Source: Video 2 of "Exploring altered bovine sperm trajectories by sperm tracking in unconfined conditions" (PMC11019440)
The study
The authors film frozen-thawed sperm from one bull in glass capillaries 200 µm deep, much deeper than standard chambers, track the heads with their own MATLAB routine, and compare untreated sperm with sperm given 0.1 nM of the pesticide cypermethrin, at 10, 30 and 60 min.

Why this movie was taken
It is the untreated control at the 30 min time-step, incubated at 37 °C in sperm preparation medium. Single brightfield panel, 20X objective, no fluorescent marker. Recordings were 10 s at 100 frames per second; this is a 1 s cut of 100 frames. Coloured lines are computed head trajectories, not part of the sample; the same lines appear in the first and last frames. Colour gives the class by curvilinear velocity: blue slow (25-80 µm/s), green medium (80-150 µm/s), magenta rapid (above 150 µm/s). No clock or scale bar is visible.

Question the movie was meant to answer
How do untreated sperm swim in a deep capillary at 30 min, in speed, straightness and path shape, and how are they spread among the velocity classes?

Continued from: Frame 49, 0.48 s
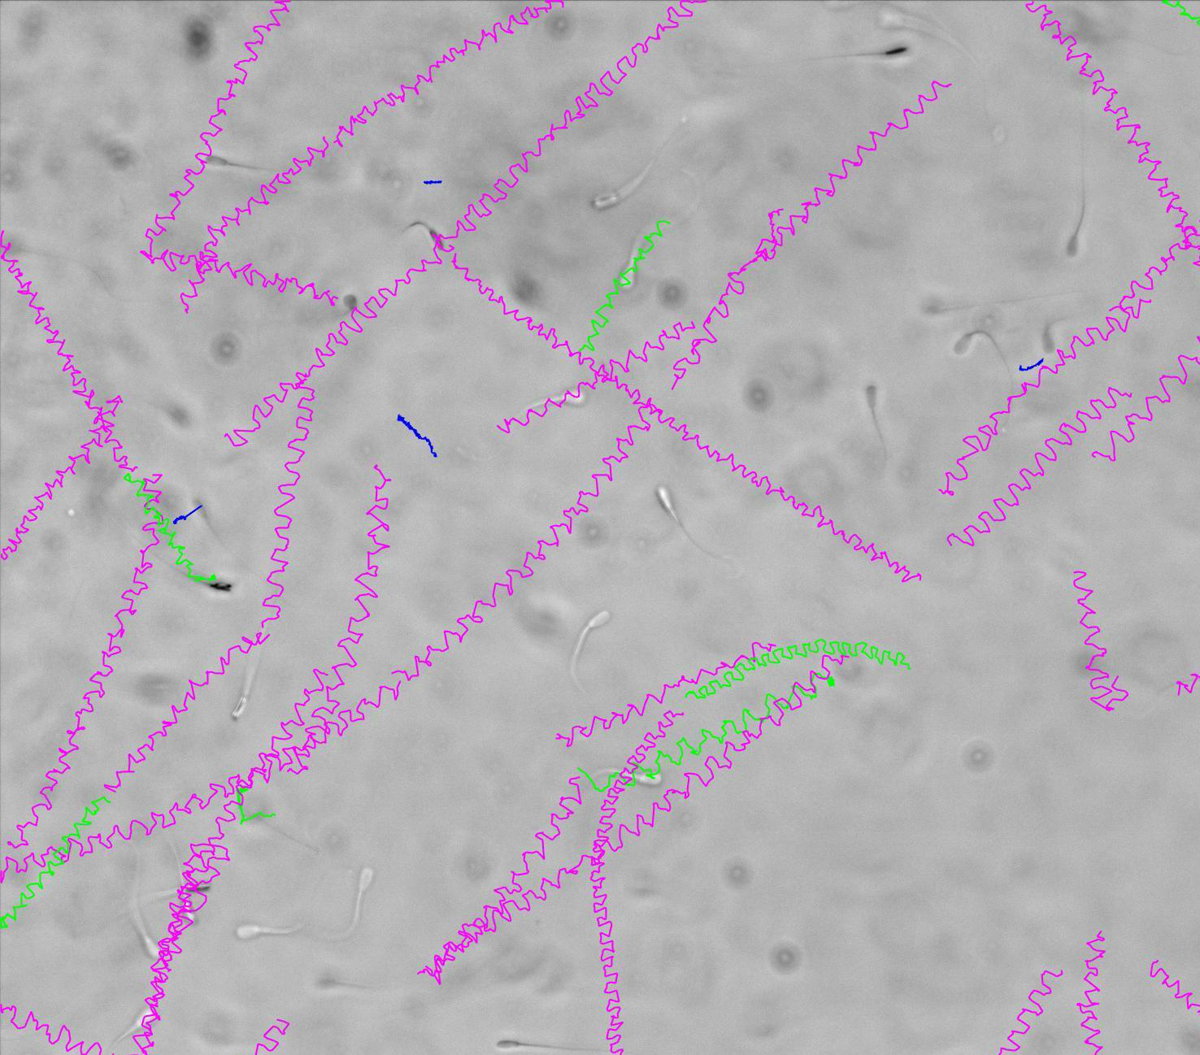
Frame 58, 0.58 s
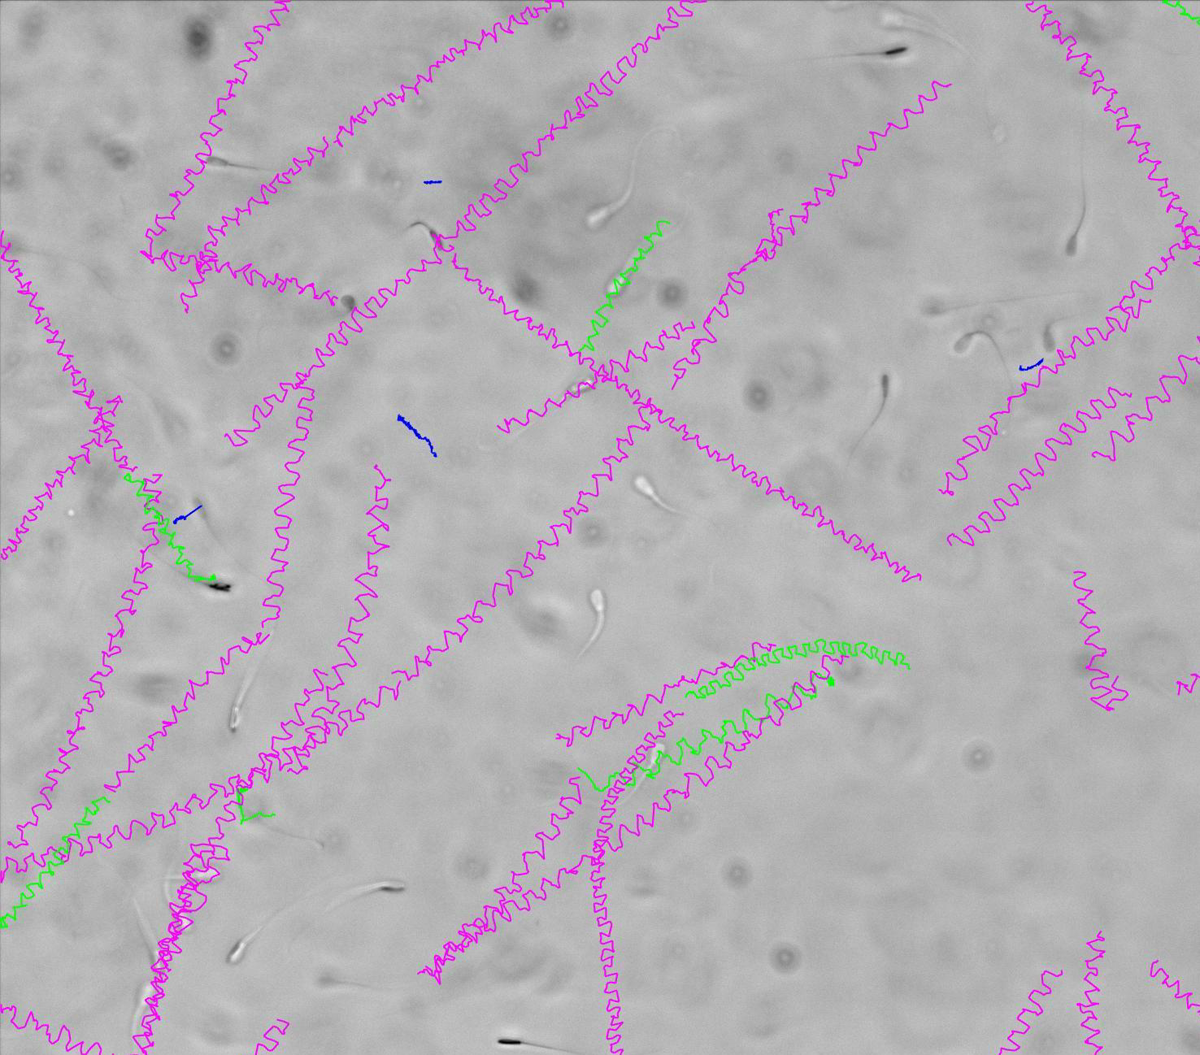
The sperm keep beating, and the untracked swimmers show that swing tempo varies from cell to cell. In the separating pair, one head swings from steep at 0.48 s to crosswise by 0.55 s and stays near crosswise to 0.58 s, while its partner does the reverse by 0.55 s. If each is about half a swing, they probably run at 6-8 Hz, slower than the 11 Hz cell above the medium-class path. Their heads move apart by more than a head length, confirming opposite directions.

The lowest of the three central swimmers reverses its lean by about 0.54-0.55 s but has not regained it by 0.58 s, which fits its slow cycle. Another sperm to its left reverses and returns in about 0.09 s, near 11 Hz, yet the two gain a similar two-thirds to three-quarters of a head length. Head swing adds to curvilinear speed, but a faster swing does not bring more progress here.

At the lower edge of the field, an untracked head darkens from grey without advancing, perhaps tilting or rolling while stuck. The bent-tailed cell remains still.

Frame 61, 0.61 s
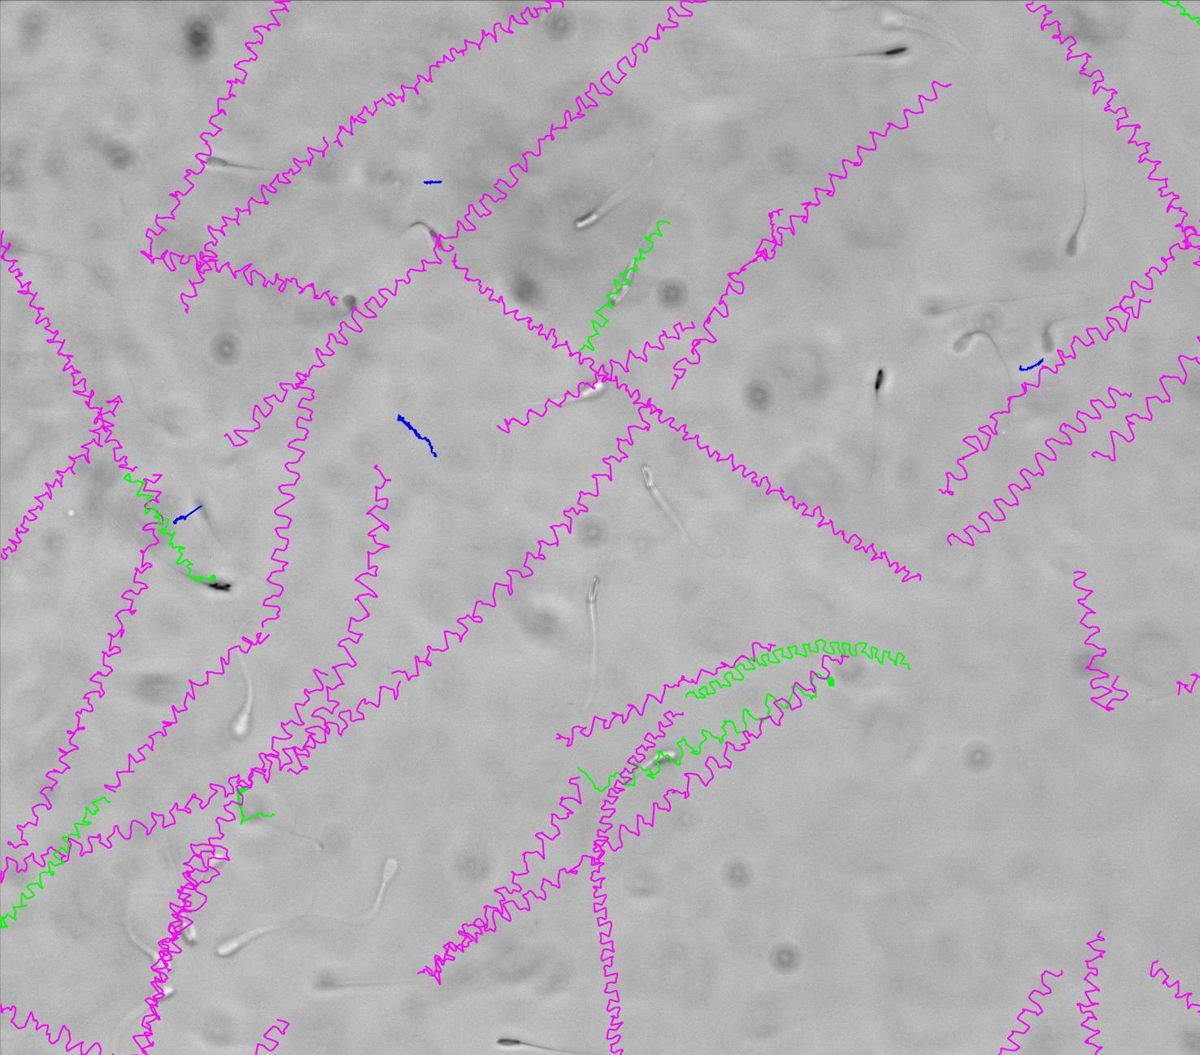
The sperm can throw the head across in a quick stroke rather than an even swing, and the separating pair show this best. The right-hand sperm keeps its head crosswise through 0.59 s, then tips it steep by 0.60 s, while its partner swings from steep to nearly crosswise. With the earlier positions, that makes one cycle last about 0.12-0.13 s, or roughly 8 Hz. The hold followed by a fast reversal probably comes from the bend switching sides near the neck, and would make the sharp teeth of the zigzag paths.

Near the centre, two swimmers turn from broad to narrow, the lowest as its bowed tail straightens, and the one above the medium-class path does the same. In these cells the head turns edge-on in mid-swing, though rolling and rocking still look alike.

The stuck head at the lower edge lightens from dark back toward grey, so its earlier darkening was a brief turn and not a lasting tilt; it is slower than the heads of the swimmers, which turn edge-on every 0.05-0.07 s. The bent-tailed cell stays still.

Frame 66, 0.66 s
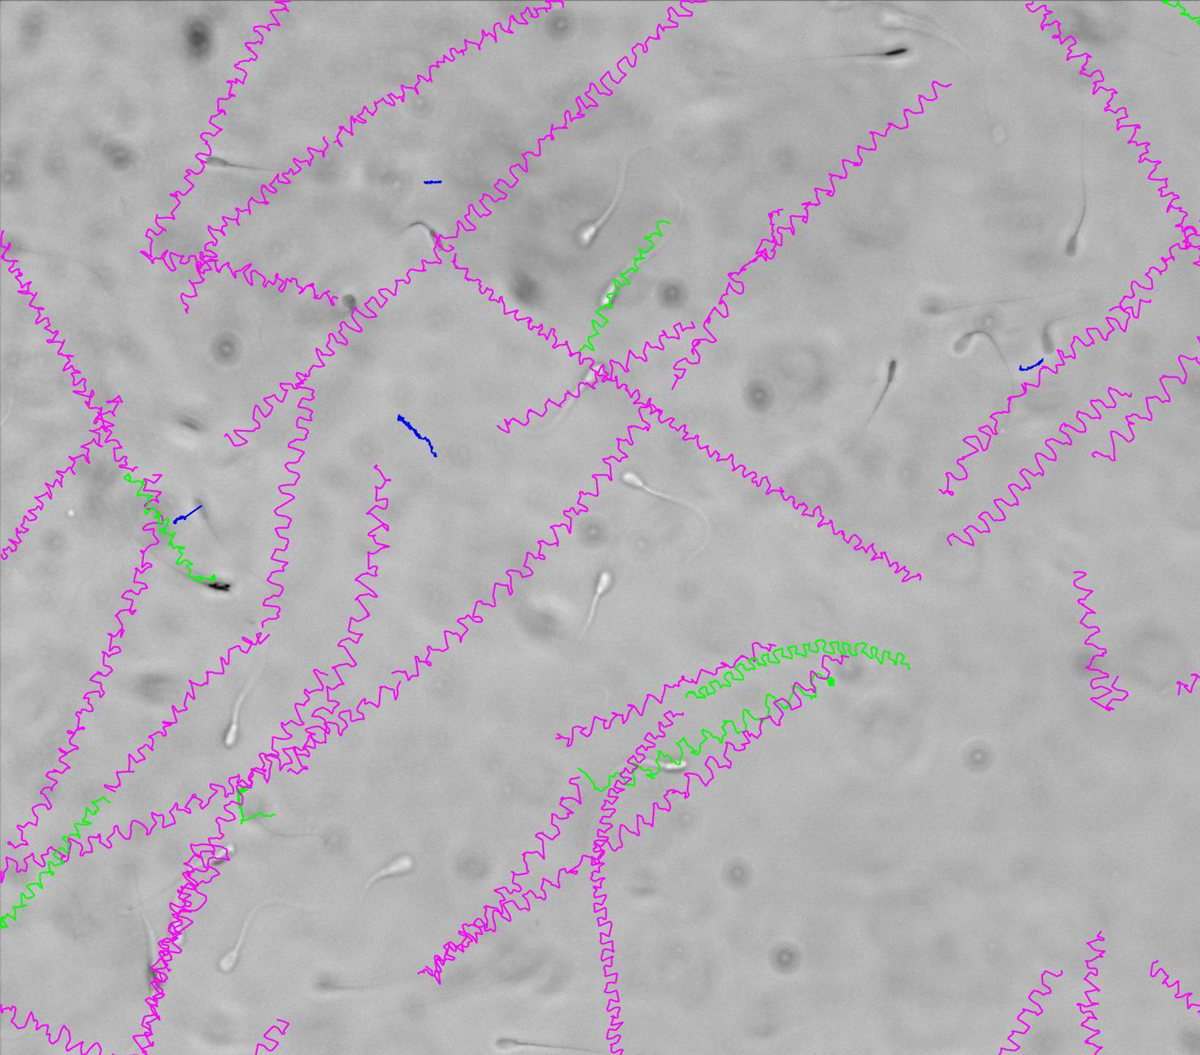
The sperm pair edge-on turning with a switch in their bend, and the separating pair, now well apart, show it in both cells. The right-hand sperm holds its head steep, flashes narrow and dark at 0.63 s, then tips toward crosswise by 0.66 s. Its partner is edge-on at 0.62-0.63 s, then swings from crosswise to steep. Each half-cycle again takes about 0.06 s, near 8 Hz, and the hold before the throw supports an uneven stroke. The face turn comes at or just before the throw, so the flagellum probably twists the head as the bend changes sides; rolling and rocking still look alike.

Among the central swimmers, the dark upper-right head turns broad and pale by 0.64 s, then narrows again. Its left neighbour swings from steep to nearly crosswise by 0.64-0.65 s with little gain, so much of the motion is again swing. The bent-tailed cell stays still.

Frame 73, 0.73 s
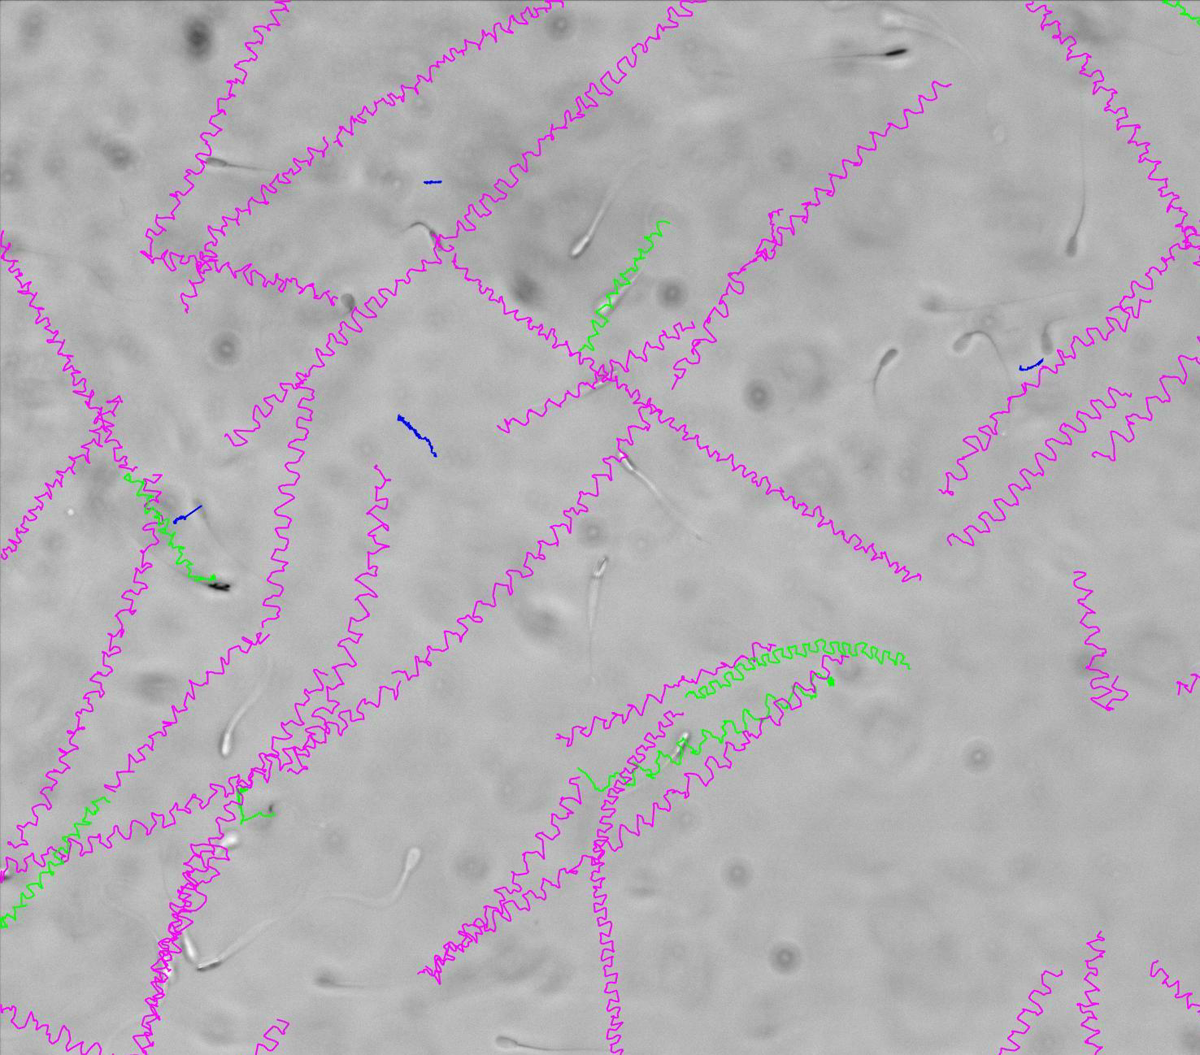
The sperm keep reversing their bends and turning their heads edge-on, each at its own tempo. In the separating pair, the right-hand cell is edge-on at 0.69 s, about 0.06 s after its last such view, which again fits roughly 8 Hz. Its head then goes from crosswise to steep over 0.03-0.04 s, so the stroke is uneven but not always a snap. Its partner turns edge-on near 0.68 s and swings toward crosswise, its head now overlapping another sperm, perhaps at a different depth.

The three central swimmers turn faster here: each repeats an edge-on view after about 0.05 s, or about 9-11 Hz if a roll gives two views. The lowest swaps its lean from one side to the other and comes back upright, gaining roughly half a head length or slightly more. A tracked medium-class cell also swings from crosswise to steep, so large head swing is not confined to untracked cells. The bent-tailed cell remains still.

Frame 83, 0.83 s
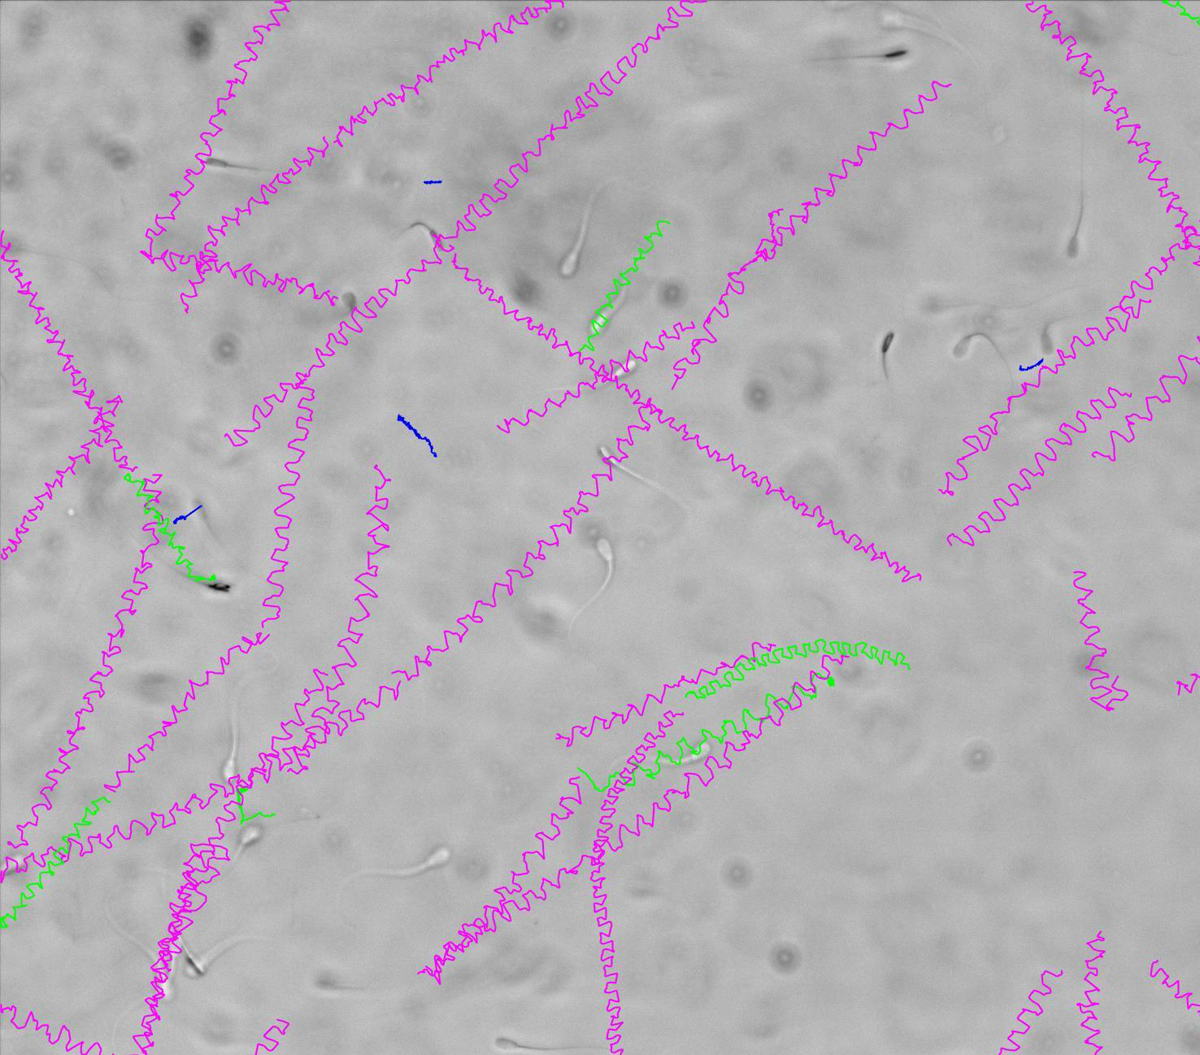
The sperm keep their own rhythms through another swing. The right-hand cell of the separating pair shows its edge at 0.75 s and again at about 0.80-0.81 s, as its head swings from steep to crosswise, still near 8 Hz. Its partner goes from nearly crosswise to steep by 0.76 s and back by 0.80-0.81 s. That cycle of about 0.07-0.08 s is faster than the 8 Hz I gave it, so its tempo may vary, though an overlapping sperm makes its outline less certain.

The lowest central swimmer bows its nearly straight tail as its head turns broad, gaining about three-quarters of a head length. The medium-class cell on the short straight path gains a similar distance, so a medium class need not mean weaker forward progress.

Near the short hooked medium-class path, a deep head darkens into a rod at about 0.77 s and fades by 0.79 s, just as a pale swimmer passes. A tail beside it, probably its own, is still waving there at 0.83 s, so the cell more likely turned or tilted at its own depth than swam away. The bent-tailed cell remains still.

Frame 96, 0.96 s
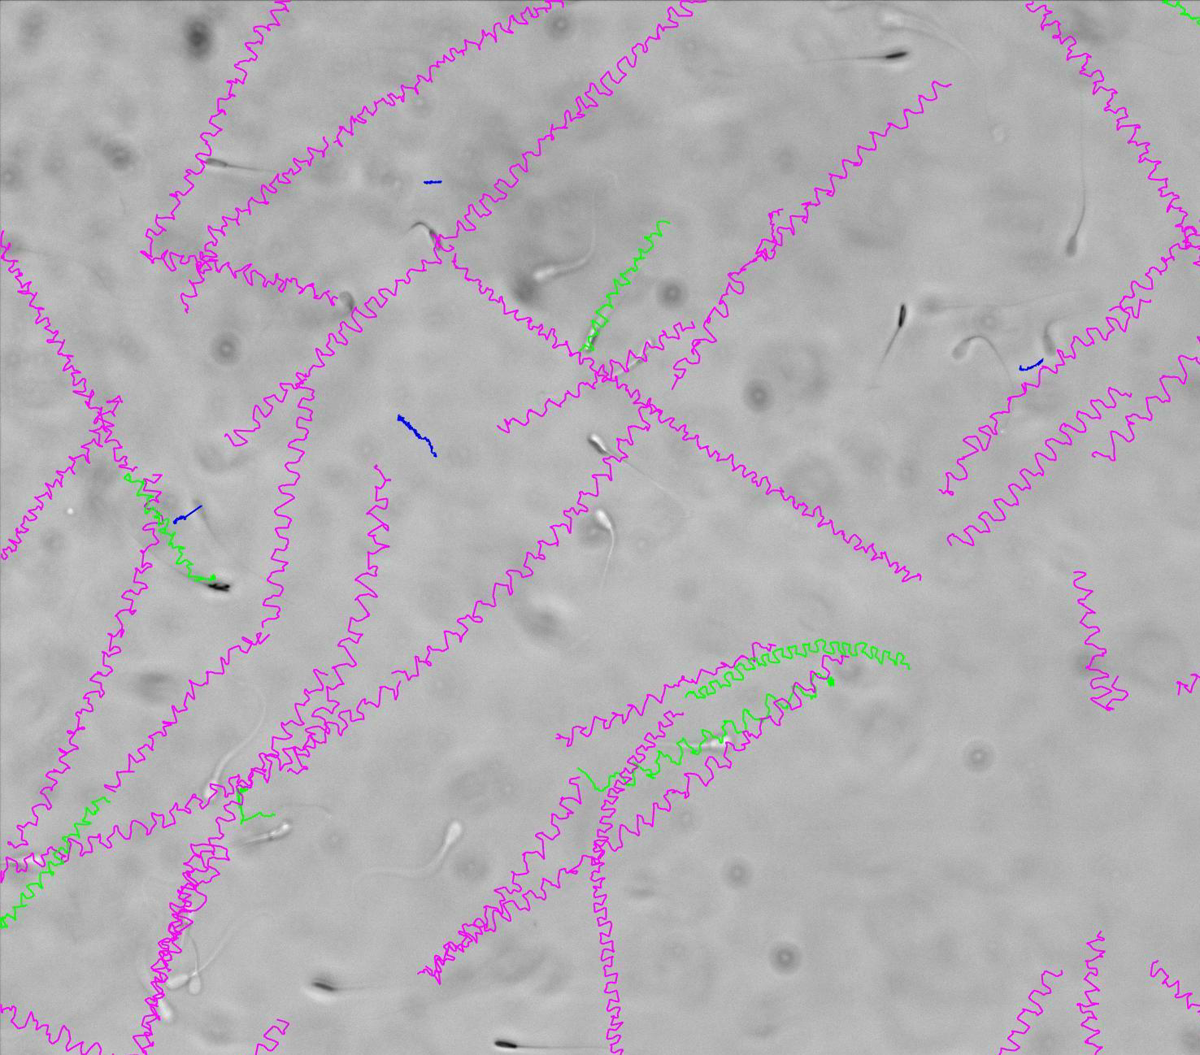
The sperm keep twisting their heads as their bends change sides, and two central swimmers now show the pairing through a whole cycle. The upper-right one turns edge-on at about 0.82, 0.87, 0.91 and 0.96 s, with broad views between that lean to alternate sides; one lean returns after about 0.10 s. That is two edge-on views per swing at about 10 Hz, although rolling and rocking still look alike in this cell.

The lowest swimmer leans the opposite way at 0.89 s and regains its lean and bowed tail by 0.96 s. This cycle of about 0.12-0.13 s, near 8 Hz, is slower than its neighbour's and close to the slow cycle it showed before, so the two cells keep different tempos side by side. It still gains about one head length.

The stuck head at the lower edge darkens again without advancing, which fits slow rocking in place. The bent-tailed cell has moved by no more than a small fraction of its head length per tenth of a second, with no sign of a beat, so it is probably immotile or stuck.

